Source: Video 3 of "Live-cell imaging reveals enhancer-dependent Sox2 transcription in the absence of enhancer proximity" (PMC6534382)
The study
The authors label the Sox2 promoter region and its enhancer, the Sox2 Control Region, in living 129/Cast F1 hybrid mouse embryonic stem cells, and film their positions together with Sox2 transcription.

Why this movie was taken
It illustrates how the automated pipeline scores transcription. One Sox2 allele (129) carries 24 MS2 stem loops in its 3' UTR; MS2 coat protein fused to tagRFP-T (grey, label MS2cp) binds these loops in RNA, so nascent transcripts can appear as a spot at the gene, over diffuse coat protein. Each frame is a maximum projection of a confocal z-stack. The dashed yellow box is the search region, centred on the tracked Sox2 promoter label (cuO/CymR, not shown). A red circle is drawn where the pipeline calls a signal; its colour intensity reflects signal intensity. No drug treatment is mentioned. The printed clock runs 0:00 to 29:00, read as min:s; about 30 s per frame (inferred). Scale bar 1 µm.

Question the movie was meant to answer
Is there MS2 signal at the tracked Sox2 locus, and if so when, for how long and how bright?

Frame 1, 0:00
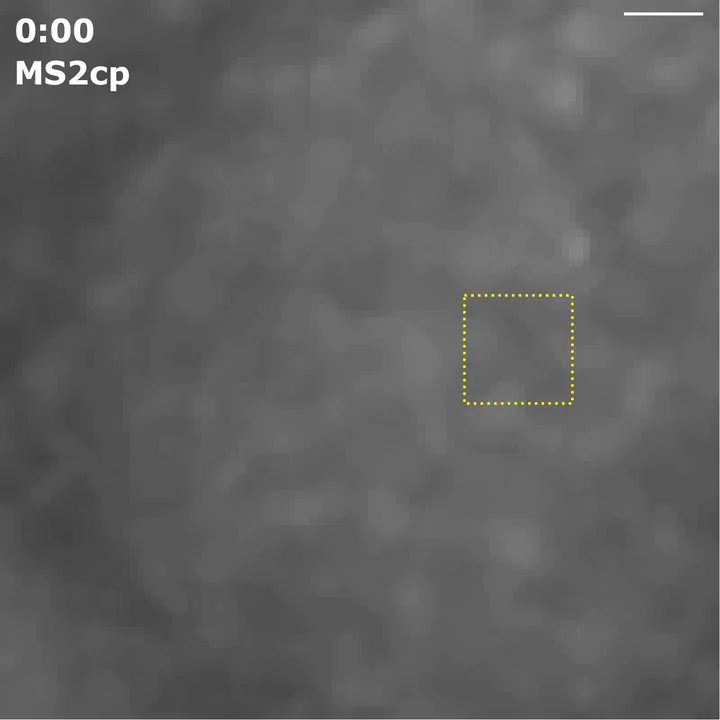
The tracked Sox2 allele is silent, or below detection, as the movie opens: its search region holds only the diffuse coat-protein level and the pipeline has drawn no circle. Sox2 encodes a transcription factor that keeps embryonic stem cells pluripotent. Its main enhancer in these cells, the Sox2 Control Region, lies roughly 100 kb away on the same chromosome, and how closely the two must approach for transcription is the study's larger question. This channel reports only the output.

When RNA polymerase II copies the 129 allele, the 24 stem loops emerge in the RNA and bind coat protein, concentrating it at the gene. Because the loops sit in the 3' UTR of a short gene, each transcript should be visible only from late elongation until release, so a bright spot probably needs several polymerases arriving close together, a burst. The Cast allele carries no loops and cannot be seen here.

Free coat protein fills most of the field unevenly, with a few brighter patches well away from the locus. These could be local coat-protein accumulations, released RNA or noise, and cannot be assigned to Sox2 transcription. One blank frame does not distinguish a pause between bursts from a longer inactive period; the following minutes will test that.

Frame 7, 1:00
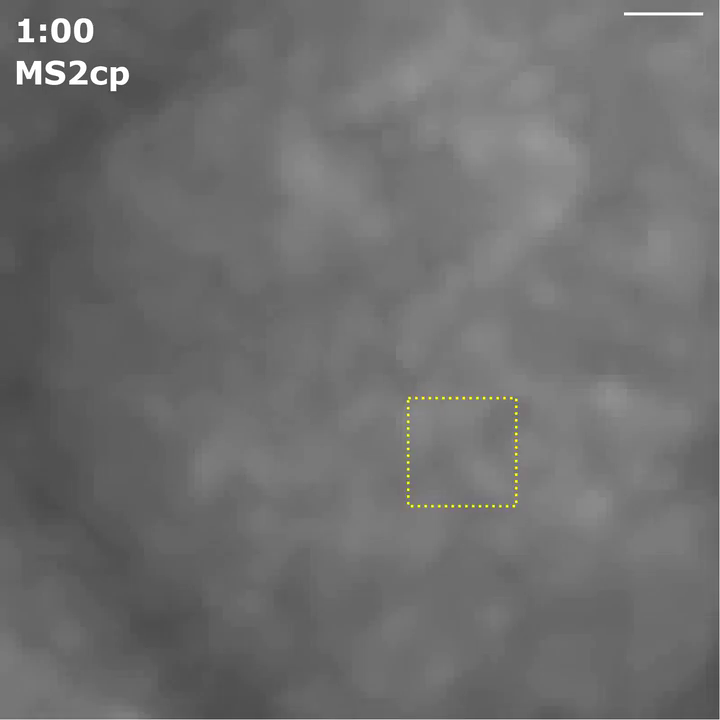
The tracked Sox2 allele stays silent, or below detection, through this first minute: its search region never holds a spot that stands out from the diffuse coat protein, and the pipeline draws no circle. With no sign of several loop-bearing transcripts gathered at the gene, the allele is probably between bursts, though one or two nascent RNAs could still be hidden in the background.

The locus meanwhile ends about 1.5 µm from where it began. Chromatin loci in other mammalian nuclei usually wander only a few tenths of a micrometre in a minute, so something larger probably adds to local chromatin motion. The edge of the coat-protein-rich region hardly moves, which makes rotation of the nucleus likelier than a shift of the whole cell. The silence persists even as the search region follows the promoter.

A compact coat-protein spot appears about 1.4 µm from the promoter partway through but stays outside the search region, so it cannot be credited to this allele. The diffuse signal also brightens across the field, which argues against any Sox2-specific change.

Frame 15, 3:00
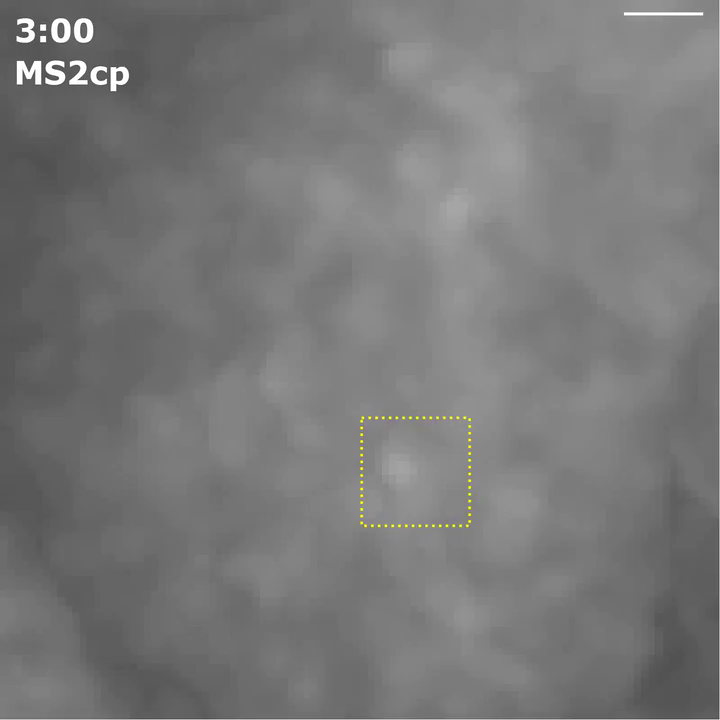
The tracked Sox2 allele may be starting to transcribe. At about 2:00 its search region holds only faint, shifting patches of coat protein, but by 3:00 a compact spot stands out there in two successive images, first about 0.4 µm from the centre of the box and then about 0.2 µm. This is what a few loop-bearing RNAs gathered at the gene would look like. A small offset is plausible because the loops lie downstream of the promoter label and nascent RNA extends from the chromatin.

The pipeline still draws no circle, so it does not score this as transcription. The caution is reasonable: patches of similar brightness lie elsewhere in the nucleus, and one sits just outside the box when the spot first appears. A chance accumulation or a passing released RNA could look the same. If polymerases keep arriving, the spot should brighten and stay with the promoter; a stray accumulation should drift off or fade.

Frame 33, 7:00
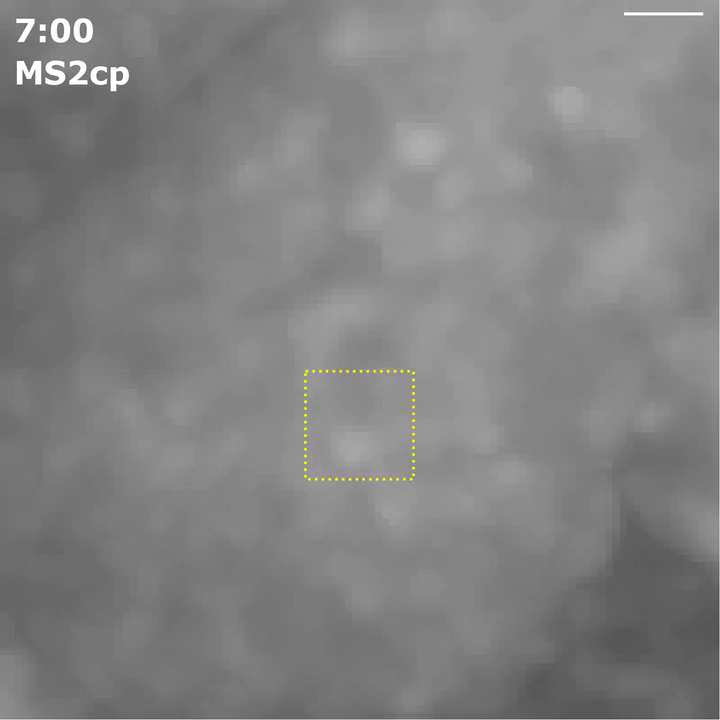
The 129 Sox2 allele fires a burst of transcription and then shuts down. The coat-protein spot first seen at 3:00 brightens while staying with the promoter, is scored from the later of the two images marked 4:00, and is brightest from late 5:00 through 6:00. Patches elsewhere do not match it, so the 3:00 spot was probably the start of this burst.

Polymerases were probably loading faster than finished RNAs were leaving. Sox2 is short and intronless, and at typical elongation rates (2 to 6 kb per minute in other cells, PMC4072947) one polymerase would cross the loops in about a minute or less, so a signal lasting minutes suggests repeated initiation, or slow 3' processing and release.

In the second 6:00 image the pipeline draws no circle although the spot is about as bright as at its scored peak, so the loss of the call is not the shutdown. The spot is stretched there, perhaps because the locus moved during the z-stack, or because RNA sits on two sister copies. The real decline follows: contrast roughly halves by the first 7:00 image and leaves a weak patch about 0.3 µm from the box centre in the second, as expected if initiation stops and the last transcripts leave. Bleaching is unlikely, since the surrounding coat protein does not dim. The pipeline scores roughly two minutes, but the spot is visible for about four and a half.

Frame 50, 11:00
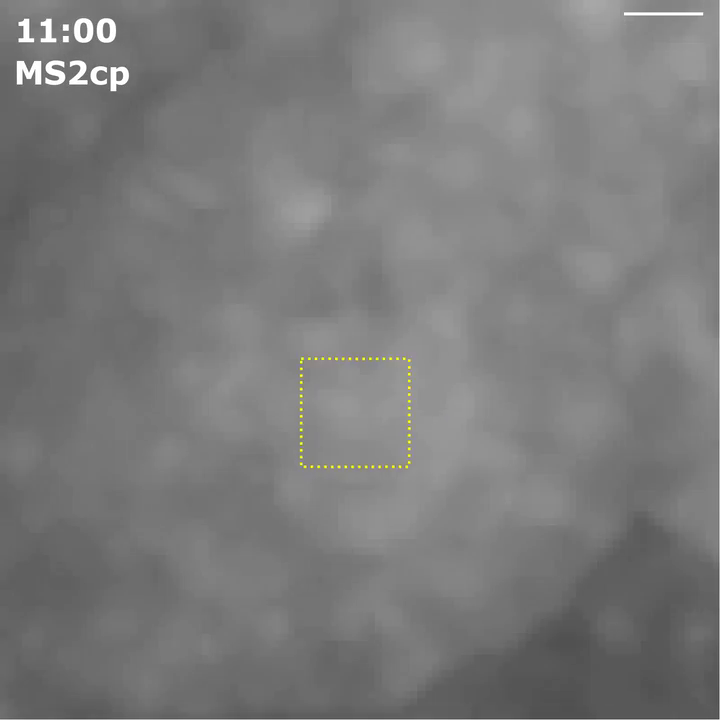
The 129 Sox2 allele falls silent and then probably fires a second, weaker and shorter burst. After the 7:00 patch fades, no distinct spot shows in the search region at 8:00 or in the first image marked 9:00. A compact coat-protein spot then reappears within about 0.2 µm of the box centre and is scored in two successive images, marked 9:00 and 10:00. It leaves only a faint patch in the next image and nothing distinct by 11:00.

The dimmer, briefer signal suggests fewer polymerases, perhaps only a few passing through the loops before their RNAs were released. The shutdown at 7:00 was therefore a short pause, and its recovery further argues against bleaching. Whether these are two bursts or one active period that dipped below detection cannot be settled here.

This call is less secure than the first: patches elsewhere in the nucleus are as bright or brighter, so its support is mainly position and persistence. A stray accumulation or passing RNA remains possible.

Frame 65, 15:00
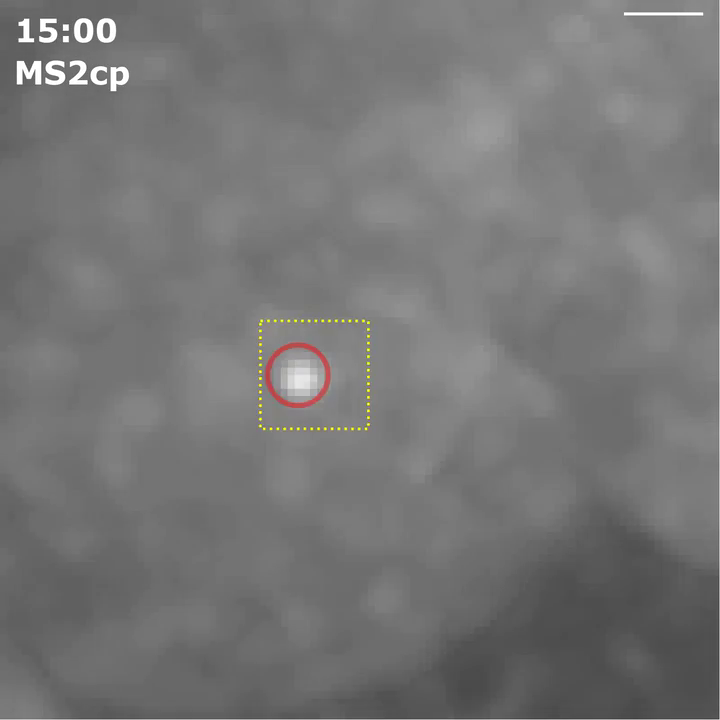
The 129 Sox2 allele fires again, and this burst is clearer than the weak second one. Its search region holds no distinct coat-protein spot from 11:00 through 12:00 and only a faint, unscored patch in the first image marked 13:00. A compact spot is scored by the second 13:00 image, brightens through both images marked 14:00 and remains intense at 15:00, while the surrounding coat protein does not brighten. Nothing else in the nucleus matches it, and it stays within about 0.3 µm of the tracked promoter, so a stray accumulation is now unlikely.

The signal nearly triples over about half a minute at 13:00, then climbs for roughly another minute to a plateau at about five times the first patch. This suggests a closely spaced group of polymerases reaching the loops together, followed by more. Since they must first copy the coding region, initiation probably resumed a minute or so before the spot appeared. The sustained brightness implies that new loop-bearing RNAs are at least replacing those released, or that release is slow. The allele evidently stays competent to transcribe through short silences, though this channel cannot say what triggers each restart.

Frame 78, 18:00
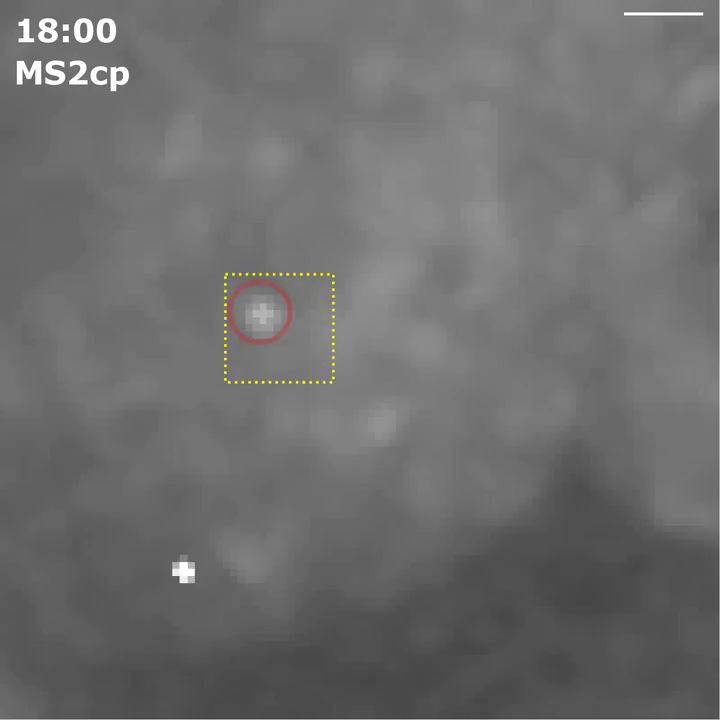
The 129 Sox2 allele sustains its burst to a peak at the first image marked 16:00, then shuts down within about a minute and begins to recover by 18:00. Seven successive images are scored from late 13:00 to late 16:00, a little over three minutes, making this the longest scored activity so far. The coat-protein spot dims by more than a third in the second 16:00 image, though it is still scored, and is only a faint, unscored patch at about a quarter of the peak by 17:00. Initiation probably slowed or stopped before the peak passed, leaving the last polymerases to finish and release their RNAs.

The patch stays on the same side of the promoter through both 17:00 images, and at 18:00 a scored spot about half as bright as the peak stands there. A few nascent RNAs may therefore have persisted through the gap, which would make this a dip in initiation rather than full silence.

The spot's offset widens to about 0.4 µm before narrowing, too little to separate real gene movement from tracking error. The sharp bright point far from the locus is probably a detector artefact, being narrower than the transcription spot and present in one image only.

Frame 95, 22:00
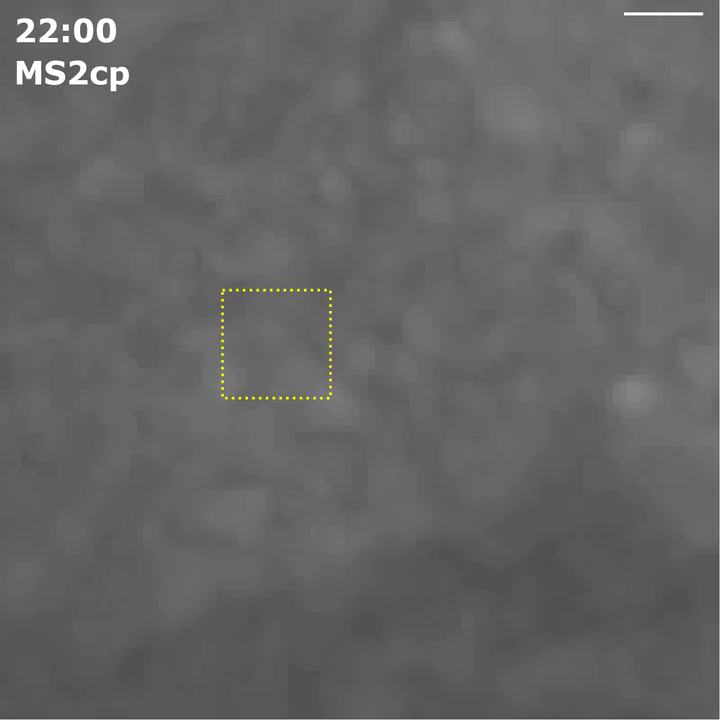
The 129 Sox2 allele keeps up the recovered burst at about half the 16:00 peak, then winds down and is undetectable by 22:00. The coat-protein spot holds steady through both 18:00 images, weakens by about a third in the first 19:00 image and rebounds in the second, so polymerase loading was probably uneven. It is still scored in the first 20:00 image, at half the late 19:00 level, and only a faint, unscored spot remains later that minute and into 21:00. Five successive images are scored, about two minutes.

The fall is about as fast as the one after 16:00: the signal halves in about half a minute and is down to roughly a third within a minute. A faint remnant then lingers for about another half to one minute, as it did at 17:00, perhaps a few RNAs held at the gene during 3' processing or a trickle of new initiation. The spot holds a steady offset of about 0.3 µm on one side of the promoter, which suggests fixed geometry or channel misalignment rather than gene movement.

Most of the fading occurs while the surrounding coat protein stays steady, so it is probably real. In the second 21:00 image a bright coat-protein spot appears about 2 µm from the promoter, too far to be this allele's nascent RNA. The whole field is dimmer at 22:00 and the search region has not moved since the image before, so a last weak signal could be missed there.

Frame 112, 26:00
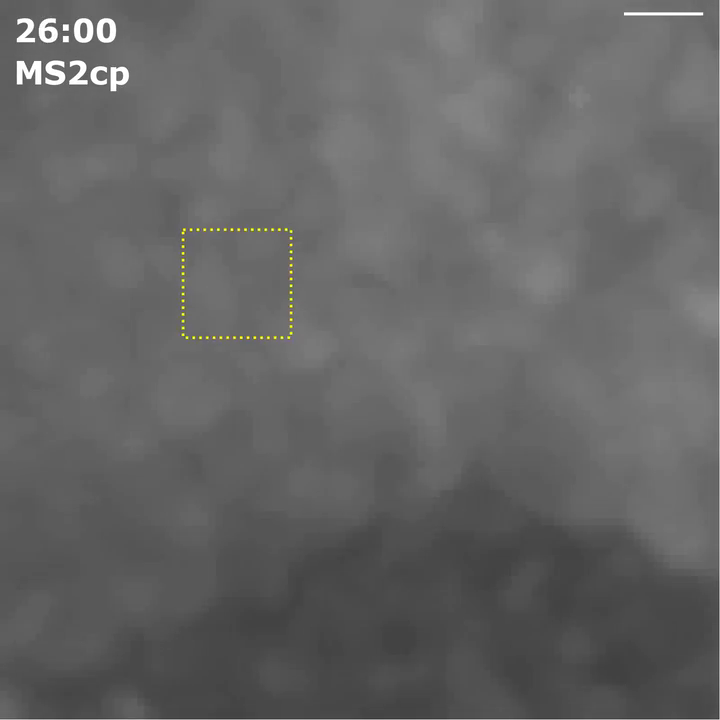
The 129 Sox2 allele is silent, or below detection, from 22:00 to 26:00, extending its longest unscored stretch so far to about six minutes since 20:00. No compact coat-protein spot holds near the centre of the search region, and the pipeline draws no circle. The dimming at 22:00 was transient: the field recovers by the next image and the locus is still blank, so the shutdown was not just lost sensitivity.

Initiation has probably stopped or become too sparse to gather several loop-bearing RNAs at once. A longer pause may mean the gene has entered a deeper inactive state, but one such interval would also fit restarts occurring at random.

A strong coat-protein spot appears nearly 4 µm from the promoter in the second 22:00 image, too far away to be this allele's nascent RNA. Later, a broad patch lies about 1 µm from the promoter, well beyond the earlier 0.3 µm offset, so it is probably background or released RNA.

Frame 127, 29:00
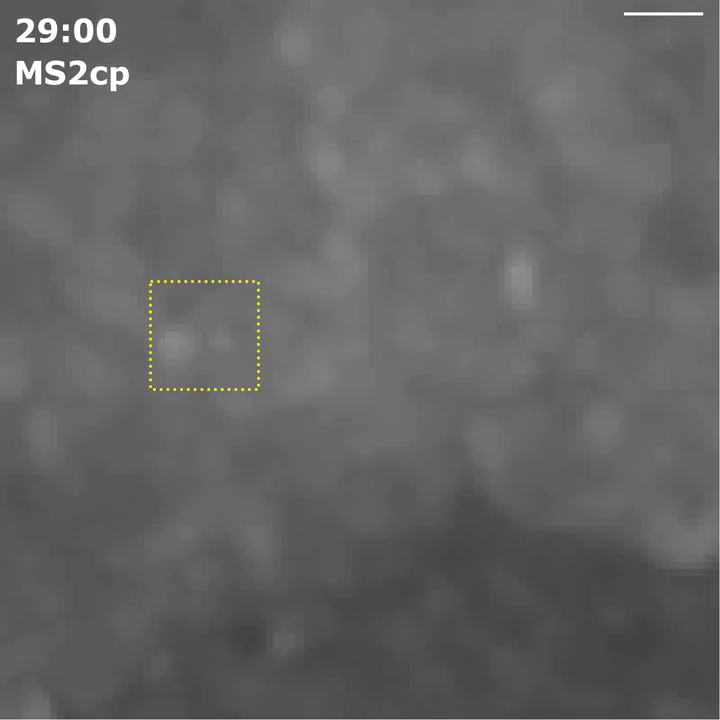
The 129 Sox2 allele stays silent, or below detection, through 28:00 and may be starting to transcribe again as the movie ends. A faint coat-protein spot appears about 0.3 µm from the box centre in the first 29:00 image and roughly doubles in the second, at about 0.4 µm, with a fainter one about 0.25 µm away on the other side. Either could be a few nascent RNAs, and the brighter stands out from its surroundings about as well as the unscored start at 3:00 and the scored spot at 10:00. It also lies on the usual side of the promoter and persists through two separate images, which favours transcription.

However, the pipeline draws no circle, and a stronger spot about 4 µm away shows that similar accumulations occur off the locus. The box does not move between these two images although the surrounding coat-protein pattern changes, so the promoter position may have been carried over and the offsets are less certain.

The unscored stretch now reaches about nine minutes, against four scored periods in the first 20. This favours intermittent initiation, with long and short pauses, but one allele cannot show whether distinct inactive states exist.

The promoter also shifts about 0.8 µm while the border of the coat-protein-rich region barely moves, so chromatin motion or nuclear rotation is likelier than whole-cell drift.

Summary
When RNA polymerase II transcribes the 129 Sox2 allele, coat protein binds the stem loops in the new RNA and gathers at the gene. Because the loops sit in the 3' UTR, the spot reports late elongation until release, a little after initiation. Over 29 minutes the allele was active intermittently. It was silent or below detection at first, showed a faint spot at 3:00, and was scored from late 4:00 to 6:00; the spot stayed bright through late 6:00 without being scored and faded during 7:00. A weak, brief signal followed at late 9:00 to 10:00. A strong one rose from 13:00, was scored from late 13:00 to late 16:00, peaked at 16:00 and fell within about a minute. A recovery at about half that brightness was scored from 18:00 to early 20:00 and faded by 22:00. No further activity was scored, although a faint spot grew over the two images at 29:00. Repeated polymerase loading probably sustained the minutes-long signals, and initiation probably slowed or stopped before each decline. Recoveries argue against bleaching as the main cause of the earlier losses. Enhancer position was not shown, so the trigger for each burst remains unknown.

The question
Yes, MS2 signal appears at the tracked locus, in four scored periods: late 4:00 to 6:00 (four images, roughly 2 minutes), late 9:00 to 10:00 (two images, about 1), late 13:00 to late 16:00 (seven images, a little over 3) and 18:00 to early 20:00 (five images, about 2). The 15:00 frame shows a strong spot inside the circle; 0:00 and 22:00 show none. Signal above local background is strongest at 14:00–16:00, about 70% of that peak at 6:00, a little over half at 18:00–19:00, and about a quarter at 9:00–10:00.

The movie answers presence and approximate timing clearly, but brightness only in relative terms: RNAs cannot be counted. The scored periods understate the visible signal. The first burst's spot lasts about four and a half minutes, from 3:00 into late 7:00, and loses its circle while still near its peak. Weak activity is uncertain, because the 3:00 and 29:00 spots are unscored and similar patches occur off the locus.

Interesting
1. Scored activity clusters in the first 20 minutes, followed by about nine minutes unscored. The promoter might have a short pause and a deeper inactive state. Confidence is low from one allele; random restarts also fit. Test by fitting pause lengths from many hour-long recordings with one-state and multi-state models.

2. The three strong signals fall at similar rates: each is down to about a quarter to a third roughly a minute after its decline begins. RNA completion and release may set a common rate once initiation stops. The similarity is measured from only three declines sampled every half minute, so confidence is moderate. Test with two-colour loops, 5' and 3' in the same RNA, imaged faster, and compare with decay after an initiation inhibitor such as triptolide.

3. Two faint spots about 0.6 µm apart share the search region at 29:00, and the first burst's spot is stretched at late 6:00. Both could be nascent RNA on replicated sister copies; motion during the stack could explain the stretch, and one nascent and one released RNA the pair. Confidence is very low; noise is equally plausible for the pair. Test with a cell-cycle reporter and the promoter channel, looking for paired promoter labels.

